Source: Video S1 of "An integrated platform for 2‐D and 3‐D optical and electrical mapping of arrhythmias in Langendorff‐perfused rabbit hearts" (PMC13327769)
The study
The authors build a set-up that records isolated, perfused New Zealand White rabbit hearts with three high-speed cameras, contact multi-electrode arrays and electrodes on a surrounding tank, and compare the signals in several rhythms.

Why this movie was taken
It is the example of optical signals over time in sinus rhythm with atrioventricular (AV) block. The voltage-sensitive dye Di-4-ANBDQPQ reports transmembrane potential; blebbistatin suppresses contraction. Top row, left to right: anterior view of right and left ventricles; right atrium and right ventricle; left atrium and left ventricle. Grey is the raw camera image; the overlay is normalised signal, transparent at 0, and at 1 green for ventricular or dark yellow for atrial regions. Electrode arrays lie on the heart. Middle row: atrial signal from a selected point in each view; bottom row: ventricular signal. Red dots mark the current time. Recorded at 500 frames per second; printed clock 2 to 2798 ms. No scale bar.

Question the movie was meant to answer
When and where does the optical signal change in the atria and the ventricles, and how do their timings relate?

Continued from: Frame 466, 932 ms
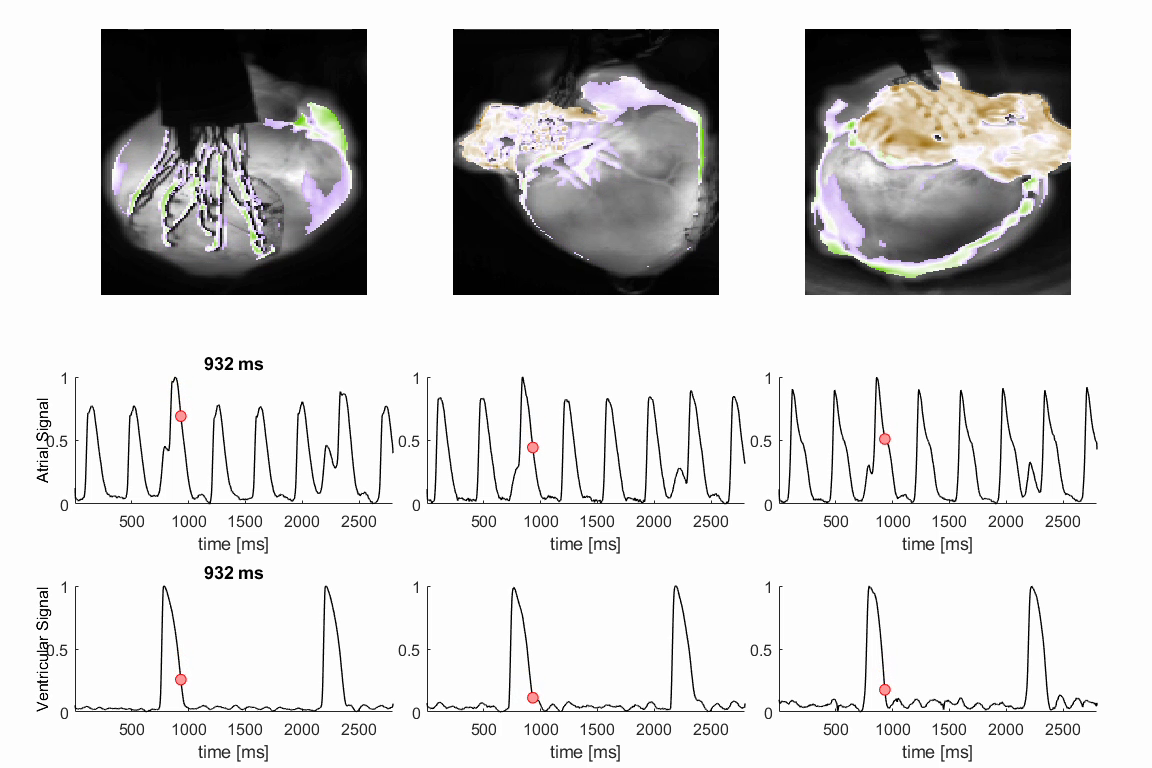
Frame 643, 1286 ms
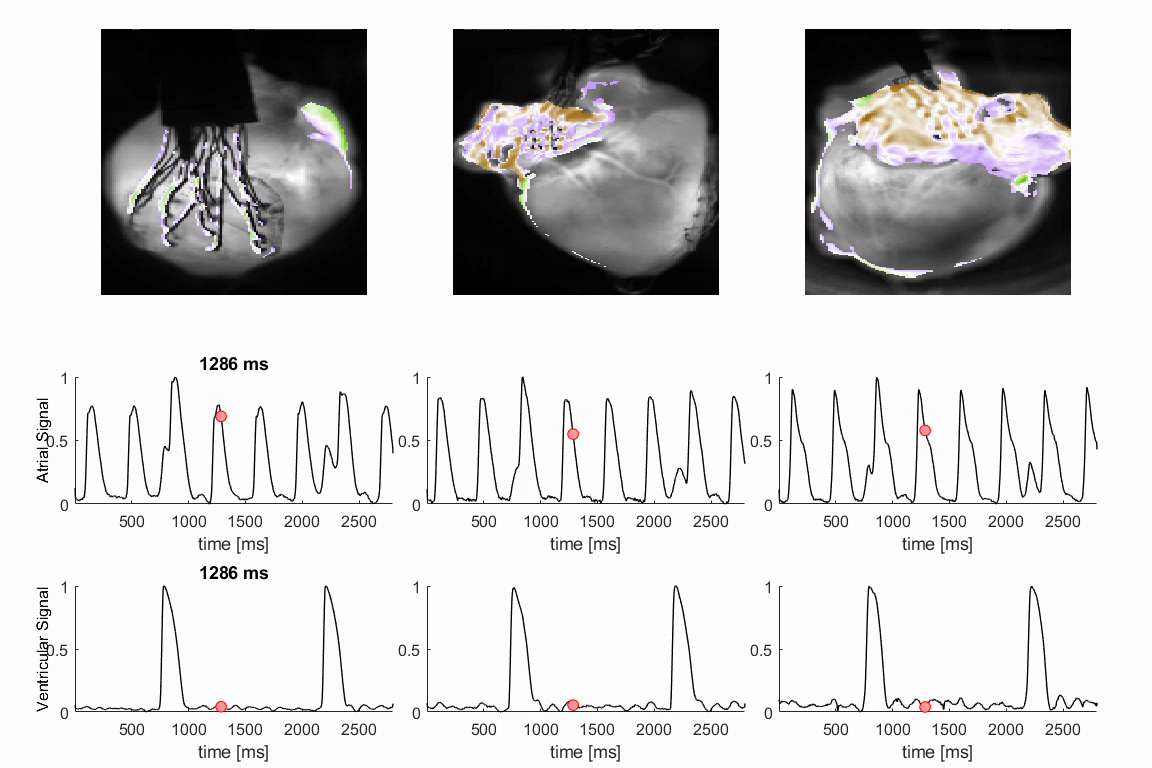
The ventricles settle back into diastole while the atria recover and fire again, so the escape beat has not reset the atrial rhythm. By 992 ms the ventricular points are near baseline; by 1052 ms the atrial points follow. The next atrial depolarization is well developed at 1226 ms, keeping the roughly 370 ms cycle, and its peaks return to their earlier heights. Both findings favour ventricular light, not retrograde capture, as the cause of the taller peak.

The ventricles had been repolarized for over 200 ms, so refractoriness is an unlikely reason for their silence. Their traces stay flat long after this atrial beat, supporting block.

By 1286 ms the left atrial lobe and lower margin have faded more than the array-bearing flap, roughly following activation order. The anterior upper border and right basal patch brighten again with the atria while the ventricular traces are flat, so both carry atrial light. The left rim brightens at 1112 ms with the ventricular traces flat, again suggesting motion.

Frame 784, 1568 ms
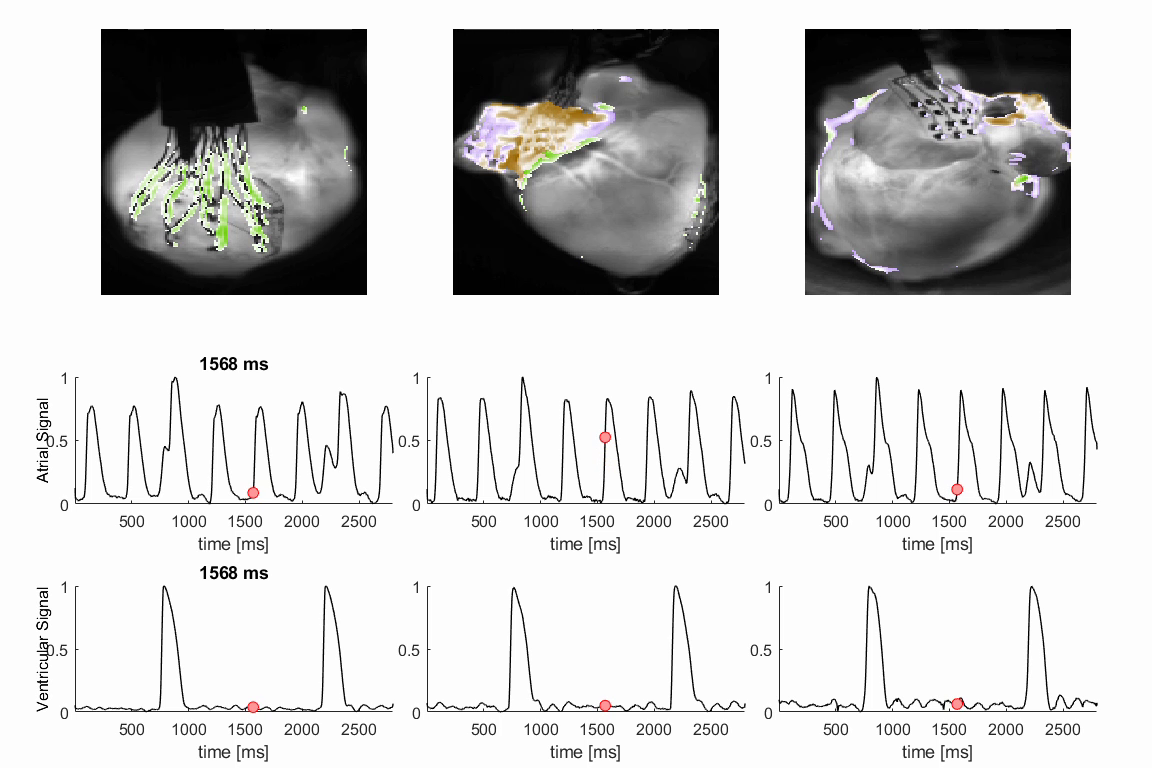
The atria finish one recovery, rest, and begin their next beat on schedule, while the ventricles stay in the long diastole between escape beats. At 1568 ms the right atrial point is near 0.52 and the left only 0.11, nearly the same phase as at 86 ms. Four cycles thus span about 1,480 ms, or 370 ms each, even though a ventricular beat fell among them. This supports a sinus pacemaker that the escape beat did not reset.

Left atrial repolarization again trails the right: at 1334 ms the points are near 0.44 and 0.2. By then the lobe has largely recovered, while signal persists in the flap around and especially beyond the array. That region is at rest by 1382 ms, so recovery broadly follows activation order.

The ventricular traces stay flat. The left apical rim brightens after the atrial beat and fades before the next, perhaps because residual atrial contraction nudges the ventricle.

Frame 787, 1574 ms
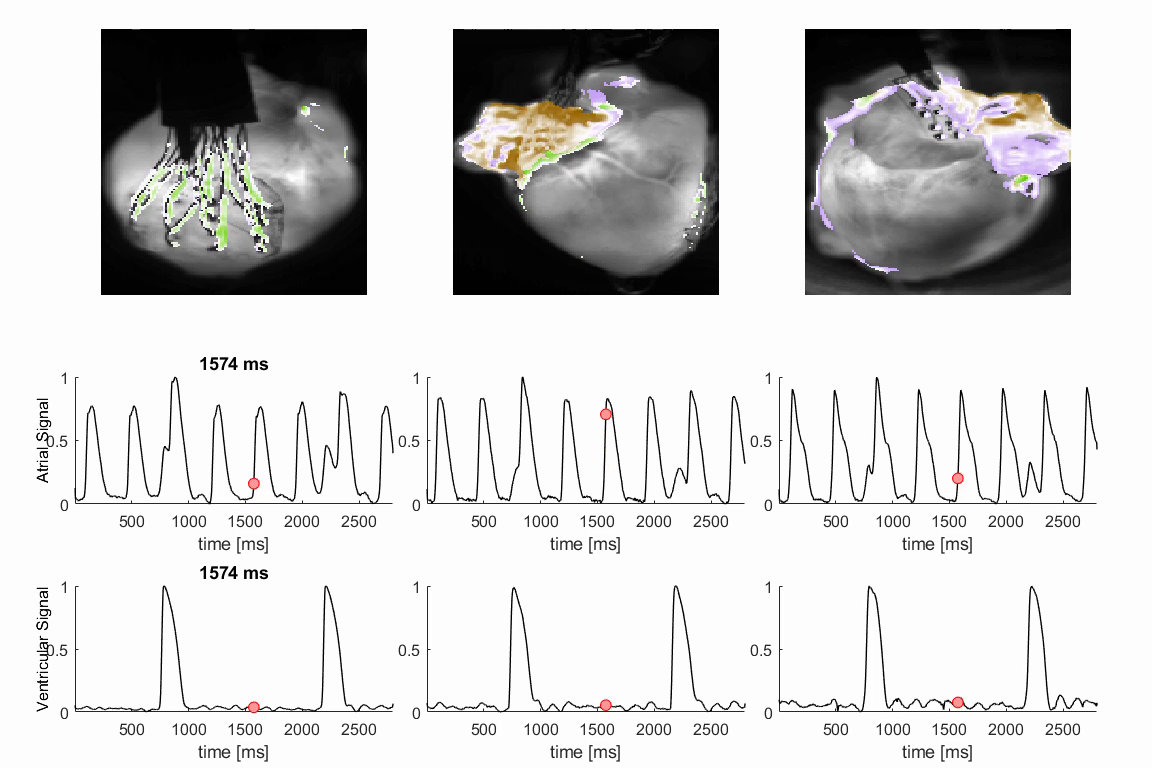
The left atrium is now being recruited from its upper side, next to the right atrium. Within 6 ms, weak signal fills the whole adjoining lobe and the nearer part of the array-bearing flap, while the flap's far side stays at rest. Most of the upper lobe is already past half amplitude and the lower lobe is not, which fits a wave arriving from the interatrial side and reaching the flap last. The low part of the lobe already showed faint streaks at 1568 ms, so a second entry route, or light scattered from deeper tissue, remains possible.

The right atrial point climbs from about 0.52 to 0.71, the left from 0.11 to 0.20. These nearly match the values at 464 ms, exactly 1,110 ms or three 370 ms cycles earlier. The escape beat between them therefore left both pacemaker timing and interatrial conduction essentially unchanged, as expected if it never entered the atria.

The ventricular walls and traces remain at rest, though this beat is too young to test conduction.

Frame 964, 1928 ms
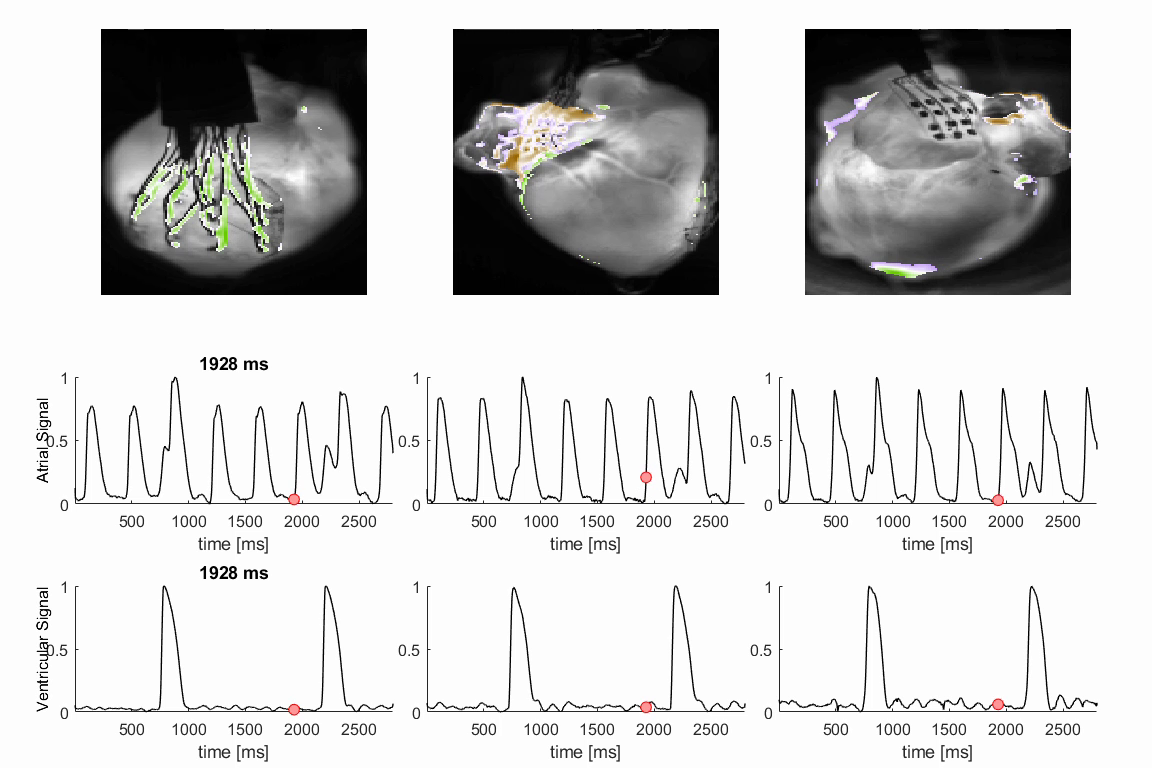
The atria complete another beat and the right atrium starts the next, while the ventricles again fail to respond. Both atria are broadly depolarized at 1634 ms. Repolarization then leads on the right: at 1694 ms its point is near 0.28 and the left near 0.48, with left signal concentrated in the flap while the lobe has largely recovered. All three points are at baseline by 1808 ms.

At 1928 ms the right atrium fires around its array, while the outer appendage and the left atrium still rest. Its point, near 0.21, fits four 370 ms cycles since 446 ms, so the same pacemaker probably continues unperturbed.

The ventricles had over 300 ms to receive the previous impulse, yet their traces stay flat, supporting persistent block. The apical rim brightens as atrial signal disappears, again suggesting motion.

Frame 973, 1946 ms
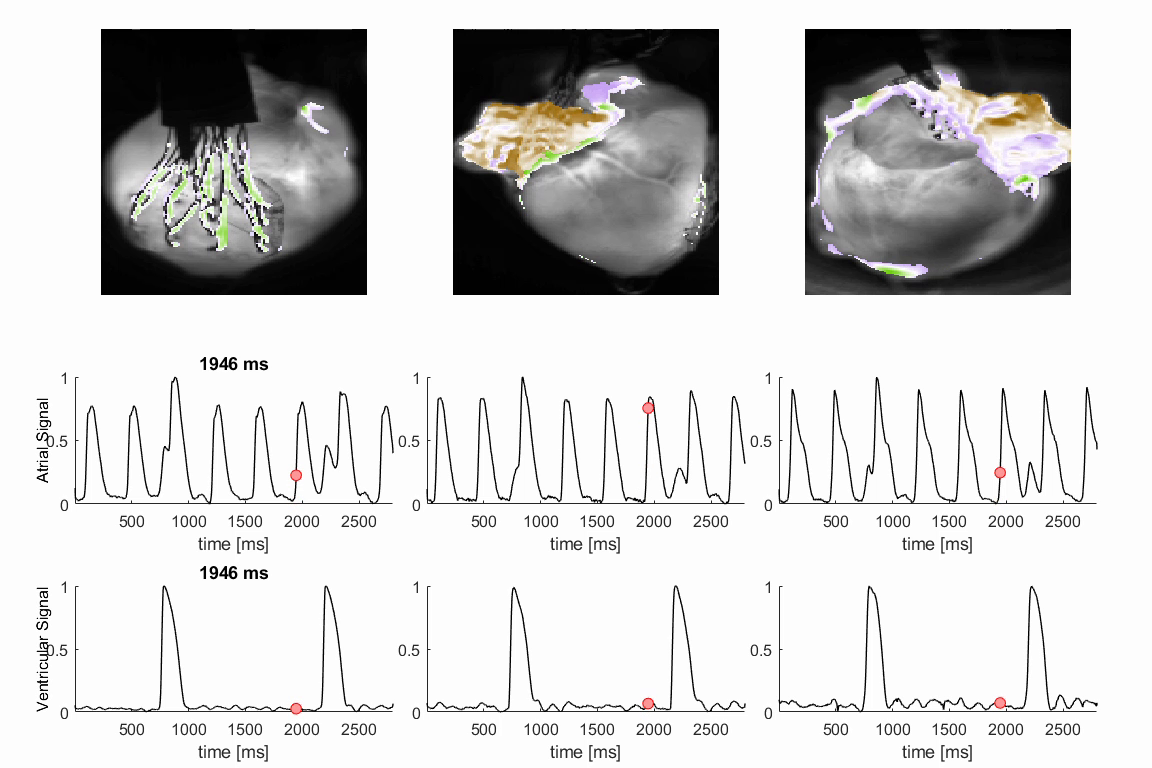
The left atrium now joins the beat that began in the right atrium. Depolarization spreads from around the right atrial array to the outer appendage, mostly filling it by 1940 ms, and the right point climbs from about 0.21 to 0.76. The left point barely moves until 1934 ms, then reaches about 0.14 at 1940 ms and 0.25 at 1946 ms, so interatrial conduction keeps its usual lag.

Left atrial signal grows first at the far upper corner by 1934 ms. By 1940 ms it occupies the tissue below the upper edge and a separate faint patch low on the lobe, while part of the lobe between them still rests; by 1946 ms the lobe and the nearer flap are depolarized. By then most of the upper lobe, about half of its middle and little of its lower part have passed half amplitude, so the wave probably runs mainly from the interatrial side downward. The low patch could still mark a second entry or a deeper bundle, but it lies near tissue that carries signal in diastole and may be scattered light.

The ventricular walls and traces remain at rest. Their upper borders brighten in step with the atria, so that signal is probably atrial light or overlap.

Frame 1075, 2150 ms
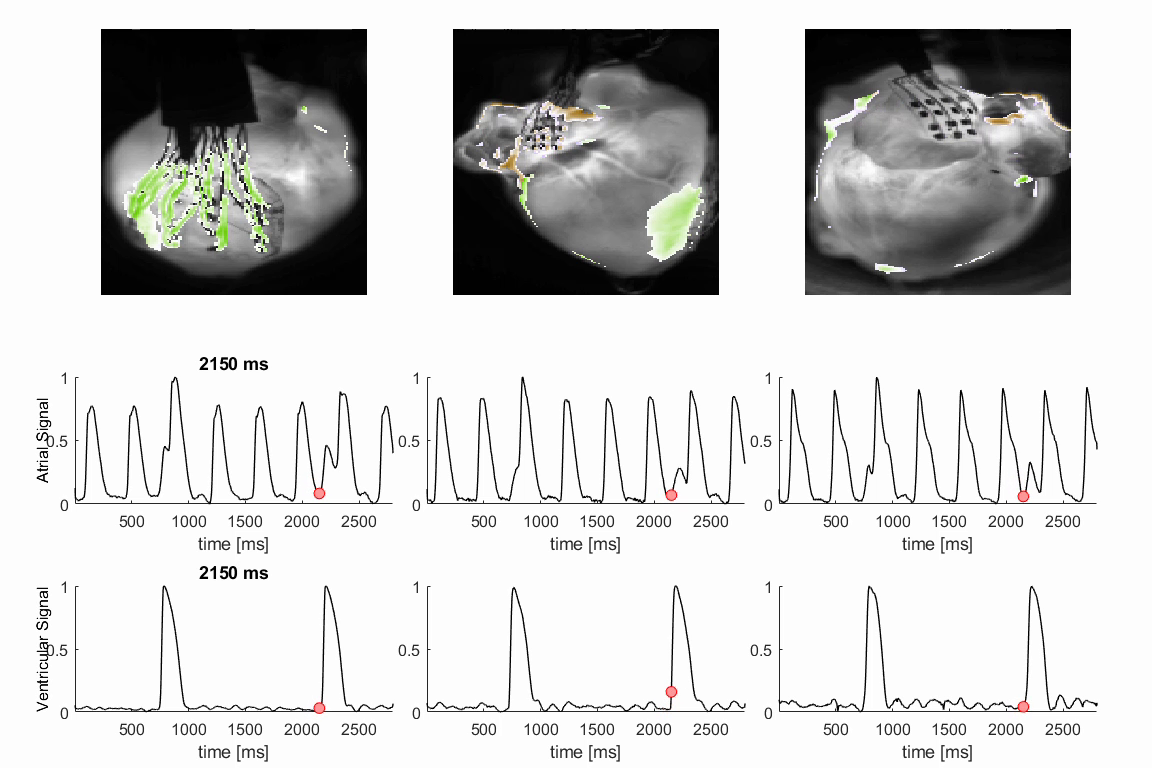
The right ventricle starts its second escape beat, again from the anterior apical free wall, while the atria return to rest. The patch is absent at 2114 ms and present in both right ventricular views by 2150 ms. The right ventricular point is near 0.16, while the anterior and left ventricular points remain at baseline. The same site fired at 728 ms, so one subsidiary pacemaker probably drives both beats with a cycle near 1,420 ms (about 42 per minute), through the same exit.

Timing now argues more strongly against conduction. The right atrial upstroke precedes this beat by about 220 ms, but preceded the first by about 280 ms. A fixed AV delay would keep that interval constant, although two beats cannot exclude variable conduction.

Before this, atrial recovery repeats its earlier order. At 2084 ms the right point is near 0.16 and the left near 0.39, with left signal lingering around and beyond the flap's array; both are near baseline by 2150 ms.

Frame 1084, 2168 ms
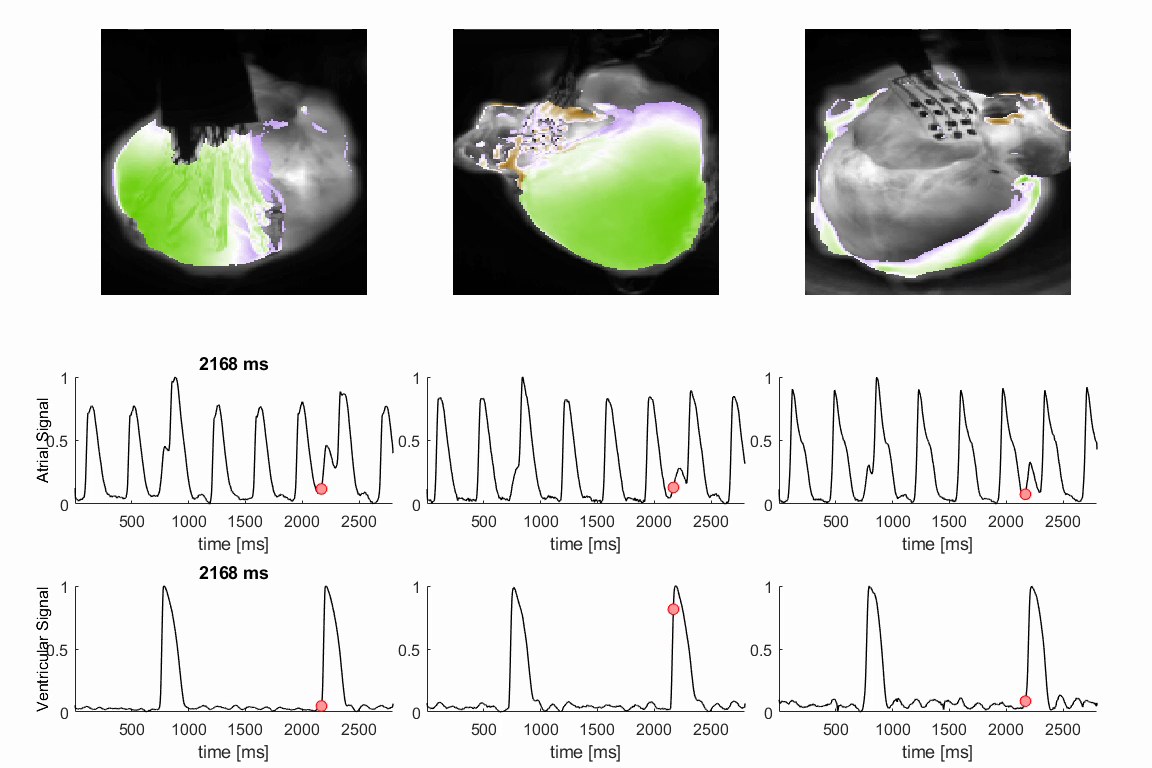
The right ventricle completes most of its second escape activation, and the wave is now entering the left ventricle along its borders. In the first 6 ms, depolarization jumps from the anterior apical patch across the lower free wall. It then reaches the base more gradually, as the right point climbs from about 0.16 to 0.82. Rapid Purkinje recruitment followed by slower muscle conduction toward the base could explain this, though filtering blurs the front.

From the front, the leading edge advances across the midline. On the left ventricle, signal widens inward from the posterior apical border and, more weakly, from the anterior border, while the central wall rests. The wave therefore probably wraps around from the right ventricle on both sides or breaks through from the septum; a working left bundle would be expected to activate this wall earlier.

The right and anterior atrial points rise slightly, to about 0.12, well before their next beat is due near 2,300 ms. That again suggests ventricular light rather than atrial capture.

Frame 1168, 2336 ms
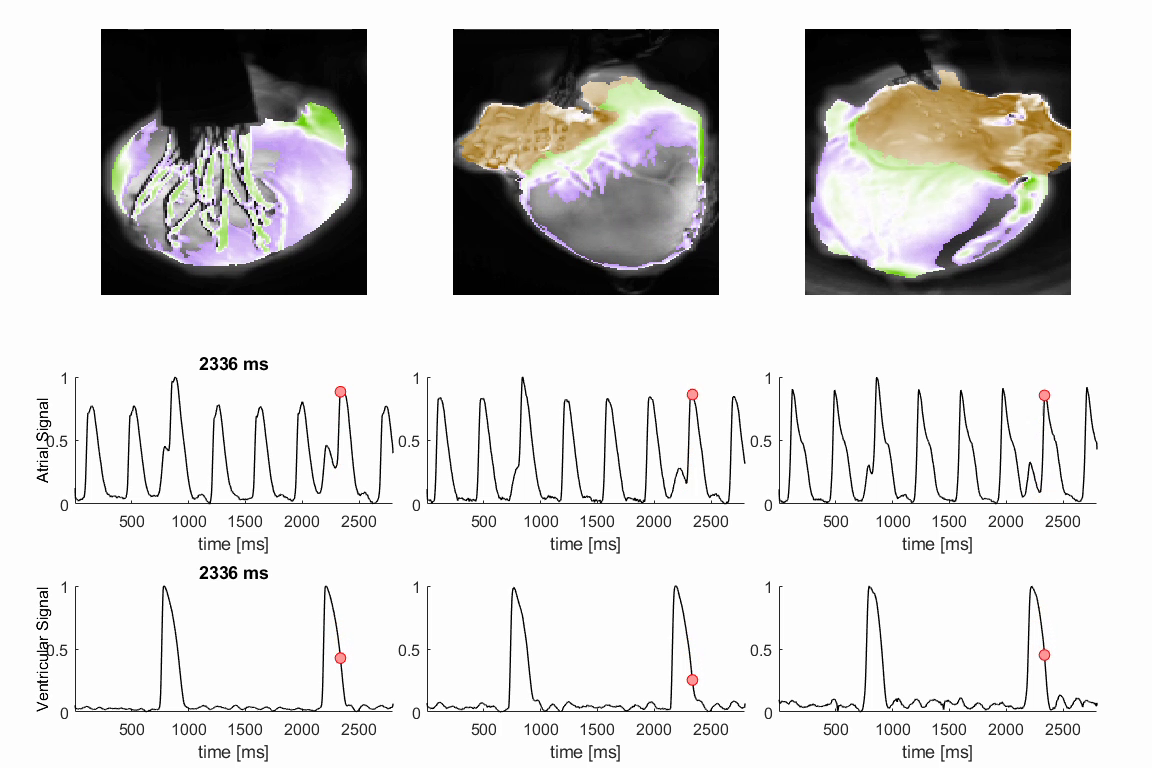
The ventricles complete the second escape beat and recover much as before, while the atria fire again on schedule. Depolarization closes in from the borders of the left ventricle. By 2198 ms only the area beneath the atrial flap lags, and by 2222 ms the whole wall is depolarized, again trailing the right by roughly 35 ms. Recovery starts on the right apical free wall: the right point reaches about 0.5 at 2306 ms, 1,422 ms after the same level in the first beat, so action potential duration is essentially unchanged. By 2336 ms a left ventricular strip near the early-activated posterolateral border has cleared while tissue under the atrium persists.

During ventricular depolarization, left atrial signal hugs the ventricular margin and fades upward with no front, favouring scattered ventricular light. True atrial activation follows: the right point passes half amplitude near 2303 ms, and in the left atrium a clear edge then moves from the lobe across the flap, reaching its far end by 2336 ms. That edge shows the left atrium activating from the interatrial side outward, and the escape beat again leaves the 370 ms rhythm intact.

